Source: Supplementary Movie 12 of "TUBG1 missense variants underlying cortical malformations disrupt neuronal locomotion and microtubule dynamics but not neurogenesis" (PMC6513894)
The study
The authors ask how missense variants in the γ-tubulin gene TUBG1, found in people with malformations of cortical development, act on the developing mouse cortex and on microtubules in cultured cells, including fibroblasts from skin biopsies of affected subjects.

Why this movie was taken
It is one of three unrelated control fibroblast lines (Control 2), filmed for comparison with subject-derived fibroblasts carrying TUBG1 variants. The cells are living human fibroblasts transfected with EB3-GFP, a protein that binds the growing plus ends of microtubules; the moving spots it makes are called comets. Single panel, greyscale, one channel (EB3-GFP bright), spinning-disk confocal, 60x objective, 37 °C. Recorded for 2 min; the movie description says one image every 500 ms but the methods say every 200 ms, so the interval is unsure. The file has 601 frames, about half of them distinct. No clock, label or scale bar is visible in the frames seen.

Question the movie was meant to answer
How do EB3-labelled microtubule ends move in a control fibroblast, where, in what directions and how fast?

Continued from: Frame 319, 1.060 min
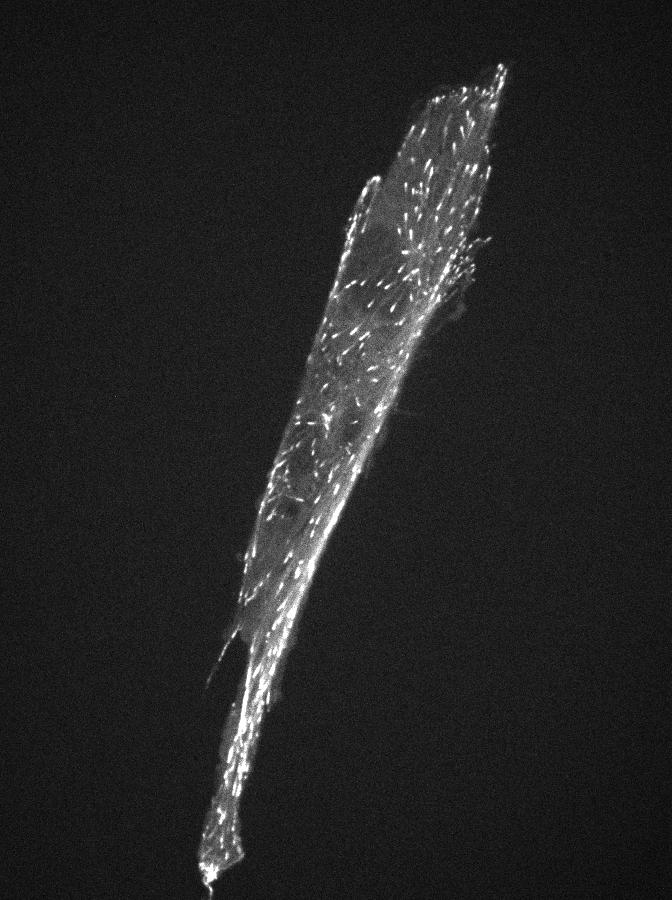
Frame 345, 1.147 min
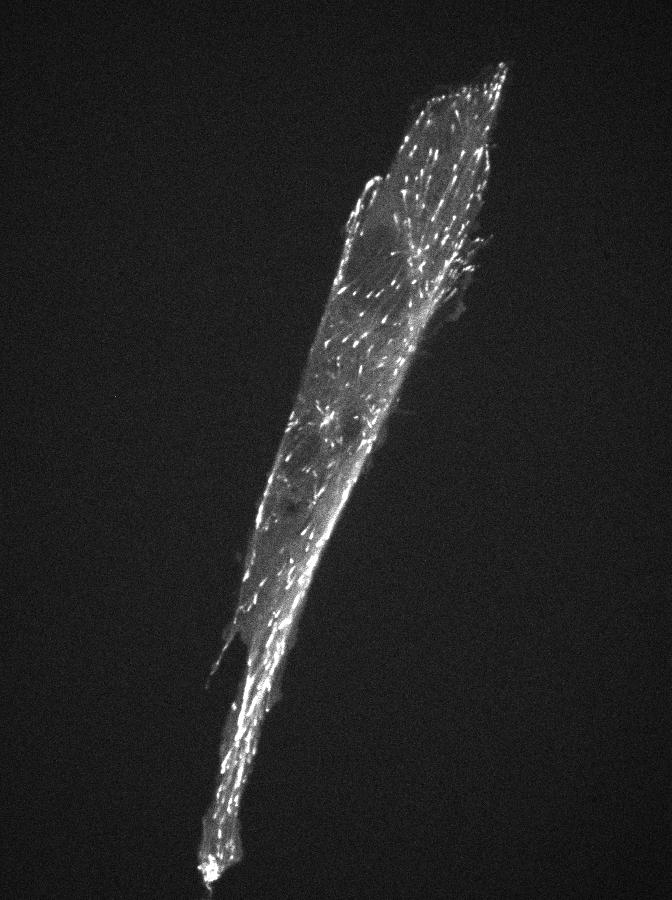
Both foci are emitting growing ends at the same time, so this cell's array is being fed from two sites. At mid-cell, the thin group present at the start becomes a compact star of short EB3-GFP rays around the unmoved core. An earlier row directed toward the thinly decorated edge advances and reaches it. On the opposite side, comets cluster and bend around the rounded dim area next to the dense edge, supporting the idea that this structure deflects microtubules.

Beside the nucleus, a star forms, then opens mostly toward the broad end as long, nearly parallel comets. One file follows the nuclear margin, so the nucleus may be guiding these tracks. Other ends still cross the nucleus obliquely, tailward, at an ordinary pace. This sustained output strengthens the case for local nucleation or anchoring, but does not show which focus holds the centrosome.

The crosswise end near the small dark structure is gone, probably having stopped growing or left focus. In the tail, comets gather at the extreme tip, while the cell outline holds.

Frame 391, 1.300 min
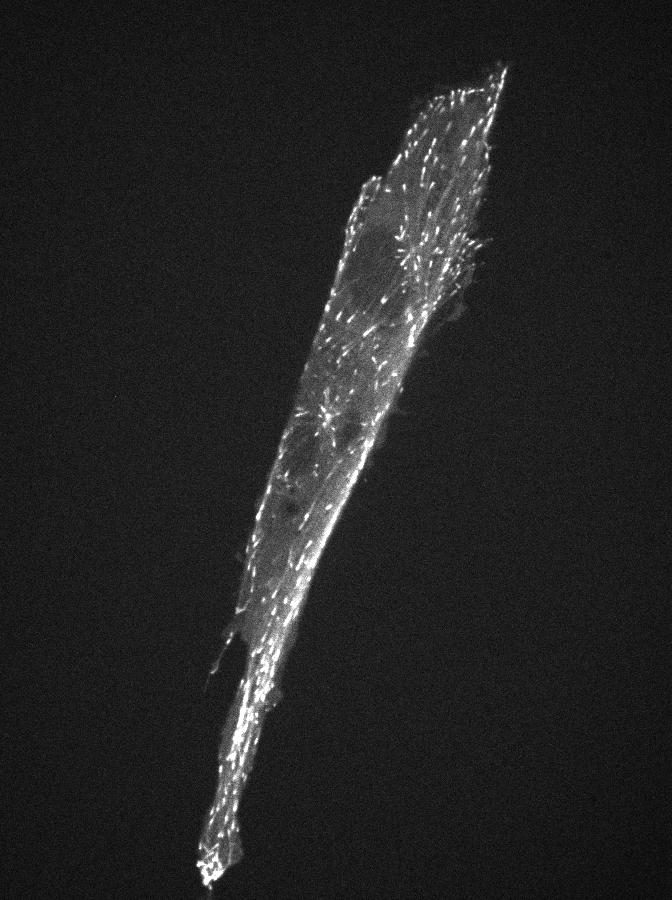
Both foci keep releasing growing plus ends, but their output is not in step. Mid-cell rays lengthen around a bright, fixed core, then detach as the core dims. Beside the nucleus, a tight EB3-GFP cluster opens into a looser star, and by the end new short comets point toward the nucleus as well as the broad end. Independent timing would fit two separate nucleating or anchoring sites, though one interval cannot establish it.

Faint lines fan from the flank focus across the nucleus and into the broad end. These are probably microtubule lattices, showing that the site holds an array and is more than a crossing point for comets. Over the nucleus, a row of ends moves toward the thinly decorated edge, then thins to one conspicuous comet. Below it, several ends share an oblique track.

In the lateral protrusion, the near-continuous lining breaks into sparser comets, so fewer ends are growing there although its shape persists. At the tail tip, the compact cluster loosens into streaks pointing different ways, perhaps microtubules bending at the boundary.

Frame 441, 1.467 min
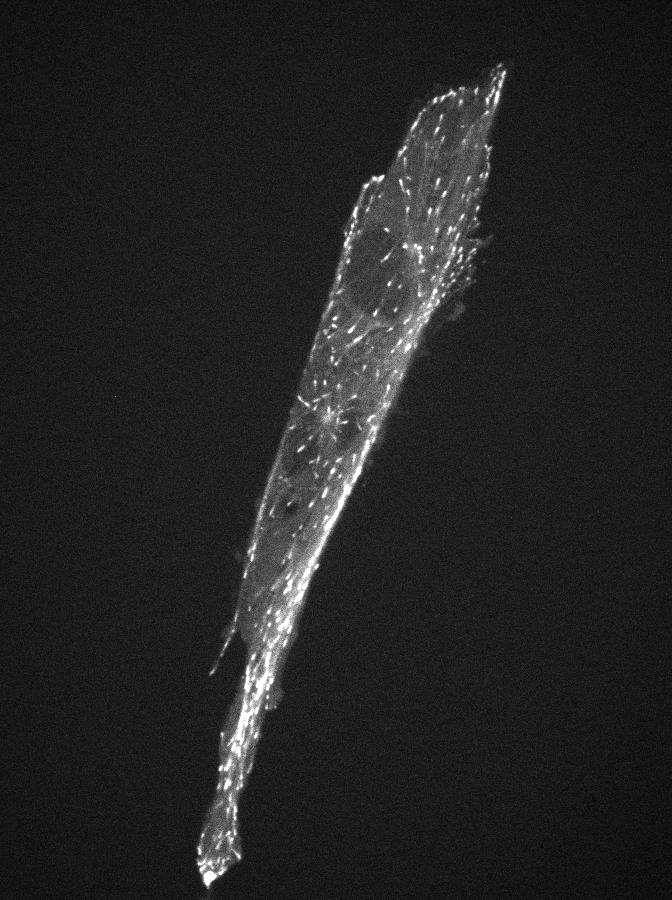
The mid-cell focus is now surrounded by more growing plus ends, while fewer remain around the nuclear flank. At mid-cell, EB3-GFP comets gather tightly on the core, open into a full, long-rayed aster, then move outward, leaving fine spokes on a dimmer but unmoved centre. Beside the nucleus, the star disperses as its ends run into the broad end, and only a short, bent row has regrouped. This opposite change argues against a cell-wide rise or fall in growth or bleaching. It fits two sites with separate timing, although a single opposite swing could be chance.

The flank still appears to anchor an array, because faint lines, probably microtubule lattices, keep converging there after most comets have left. Some of its ends cross the nucleus obliquely toward the thinly decorated edge and tail. Below the nucleus, similarly slanted ends become numerous, then thin out, while ends from mid-cell grow the opposite way through the same cytoplasm, toward the nucleus and dense edge, so the two arrays interleave there.

Comets remain in the side process and at the tail tip, and the cell keeps its shape.

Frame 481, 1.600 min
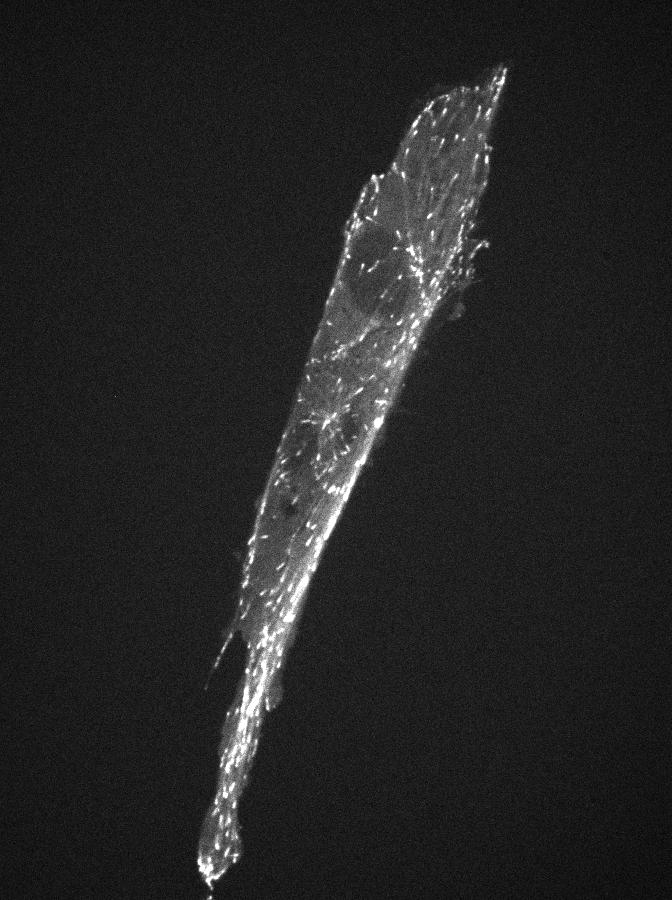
The nuclear flank has resumed releasing growing plus ends while the mid-cell focus renews its own output, so the opposite change I noted did not last, and the two sites seem to vary independently rather than alternate. Beside the nucleus, the few EB3-GFP comets build into a compact, elongated cluster. At mid-cell, a spread-out aster is replaced by short rays on a bright, fixed core; these lengthen and disperse, mostly tailward, some bending around the rounded dim area.

Below the nucleus, slanted ends merge into a dense streak directed toward the thinly decorated edge. As most comets move on or stop growing, a faint line remains along their path, probably lattices bundled into a shared track, which explains the route's intermittent use. Over the nucleus, comets move toward that same edge somewhat more slowly than the mid-cell rays disperse, a modest difference that does not require the nucleus to brake growth.

At the tail tip, the bright cluster thins, so fewer ends grow there, while a plus end reaches slightly farther along the side process.

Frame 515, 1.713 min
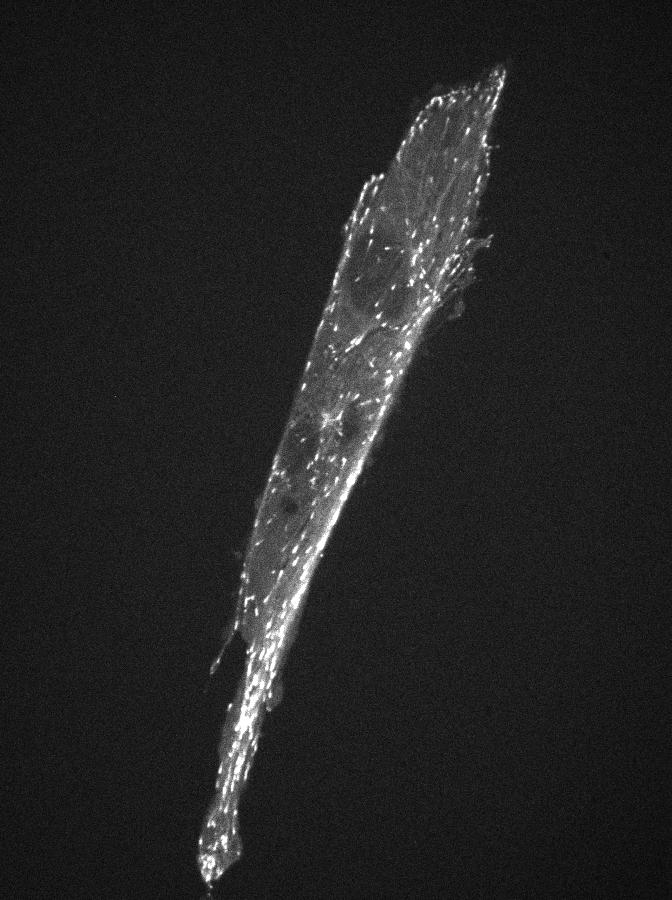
The mid-cell focus keeps supplying growing plus ends, but it sends them in different directions in turn. Early on, a file of EB3-GFP comets leaves the core crosswise toward the thinly decorated edge. After that file has run out, a short fan forms on the opposite side and curves along the nuclear-facing margin of the rounded dim area, again suggesting that this structure deflects microtubules. Other ends drift tailward past the small dark structure, and short rays then refill the unmoved core. Successive comets on one line probably reflect several microtubules sharing a track.

Beside the nucleus, the compact cluster opens into a star and loosens without comparable refilling. The faint lines fanning into the broad end remain, so the array there outlasts its growing ends.

Below the nucleus, fresh comets run along the curved line left by the earlier streak, supporting a reused track. Over the nucleus, most ends run obliquely toward the tail, but one grows the opposite way, toward the broad end, and faster than most in the cell. Growth above or below the nucleus is thus neither one-way nor always slow. In the side process, the farthest comets fade while others occupy the stretch behind them, and the cell keeps its shape.

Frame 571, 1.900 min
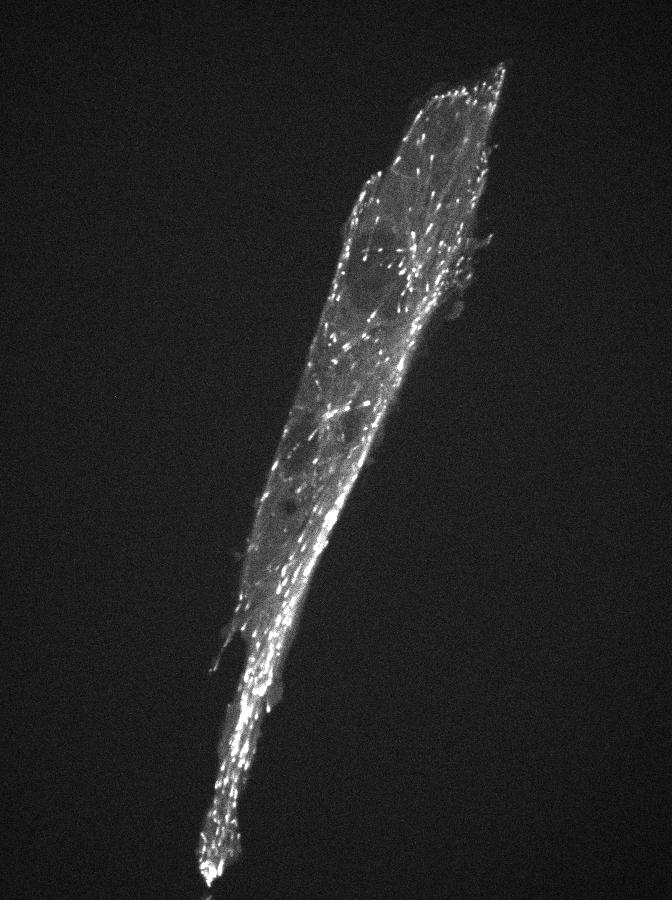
The mid-cell focus first renews its output all around, then narrows it to a few directions. EB3-GFP comets gather on the unmoved core, some skirting the rounded dim area, and open into a full aster. By the end most rays have moved away, leaving mainly two files: one toward the densely decorated edge along the dim area's nuclear-facing margin, the other obliquely toward the thinly decorated edge and tail. Few short rays refill the core, so fewer new plus ends are probably starting there, with successive ends sharing the remaining tracks.

The nuclear flank, meanwhile, regains output, so its last loosening was another lull. Comets crowd beside the nucleus, a short row extends crosswise over it, and more ends occupy the broad end's interior.

Below the nucleus, the dense streak gives way to separate comets on a long, straight line that leads back toward the flank. This supports that site as the source of the oblique traffic. Comets collect again at the extreme tail tip, while the cell keeps its shape.

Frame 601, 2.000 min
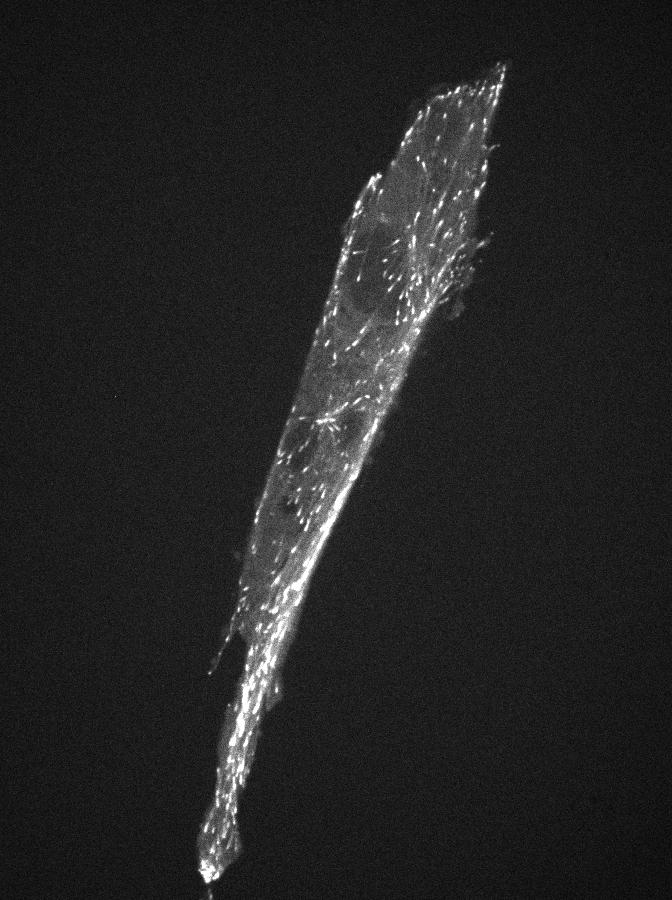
The mid-cell focus recovers from its low output, so its narrowing to a few directions was temporary. Its core stays sparse through the first half of the interval, then short EB3-GFP rays gather on it and form a compact star. The file curving past the rounded dim area toward the dense edge also refills, while earlier ends spread tailward around the small dark structure.

The nuclear flank is active too: its column of comets opens into a broad fan over the nucleus and tailward. The crosswise row over the nucleus spreads into separate ends, some now slanting tailward. Below it, new comets follow the same oblique line after the earlier ones run out, again supporting a shared track.

Over the two minutes, this control cell has renewed its array from two fixed foci. Nearly all ends in the broad end grew toward its margin, and about nine in ten in the tail grew toward the tip, with little shape change. Ends crossing the nucleus kept about the usual pace; growth was slowest at the tail tip and the broad end's margin, where ends advanced at about a third to a half of the rate inside the cell. Absolute speeds need a scale and a secure frame interval, and which focus holds the centrosome remains unresolved.

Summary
This control fibroblast keeps its elongated shape while renewing its microtubule array from inside. EB3-GFP marks only growing plus ends. At mid-cell, ends radiate from a fixed focus throughout. Its comets are sparsest near 1.03 min, full near 1.47 min, few again around 1.90 min and renewed by 2.00 min. Faint spokes, probably microtubule lattices, keep converging there when comets are few.

A second focus lies on the nuclear flank. Ends leave it from early on, it is recognisable as a star by 0.73 min and it is clearly radial by 1.06 min. It feeds the broad end, the nuclear surface and an oblique route toward mid-cell. Neither site releases ends in bursts stronger than chance would give, and their outputs show no clear correlation. Between the foci the two arrays overlap with opposite polarity. γ-Tubulin probably nucleates or anchors microtubules at these foci, but it was not imaged. Two control cells from the other control lines each show one dominant radial source, so the two-focus layout may be particular to this cell.

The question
The movie answers this partly. Where is clear: comets occupy two foci, both lateral edges, the tail, the side process and the nuclear surface (0.00, 0.42 and 2.00 min). Direction is also clear: ends move outward from each focus, about 97% of those in the broad end run toward its margin, about 90% of those in the tail run toward the tip, and all those followed in the side process run tipward. Over the nucleus most run obliquely tailward from the flank, with a few toward the broad end (0.4 and 1.6 to 1.7 min). Only relative speed can be given: most of the interior shares a similar pace, including the nuclear surface, and growth falls to about a third at the tail tip and a half at the broad margin. Absolute speed is unanswered, because there is no scale and the frame interval is unsure. One control cell also cannot show a variant effect.

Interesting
The cell has two radial foci. One could be the centrosome and the other a second nucleating or anchoring site, perhaps Golgi membranes, which in other cells nucleate microtubules through γ-tubulin (PMC4639703). I am fairly sure of two foci but unsure of their identities. Centrin, γ-tubulin and Golgi markers, then nocodazole washout or centriole removal, would separate the possibilities.

Plus ends slow at both cell ends. Slower EB1-marked growth toward the margin is known from other fibroblasts (PMC4962100); contact with the boundary, crowding or local regulation might cause it, and turning out of the plane could exaggerate it. I am fairly sure of the slowing, not its cause. Fast volumetric tracking of EB3 and tubulin near the margin, on patterns that set the cell's shape, would test it.

Successive ends reuse an oblique route below the nucleus, which is still visible as a faint line when comets are few (1.60 min). This suggests bundled microtubules guiding new growth, or repeated regrowth of the same ones. I am fairly sure of the reuse. Tubulin co-imaging would distinguish these, and cutting the route with a laser would test guidance.

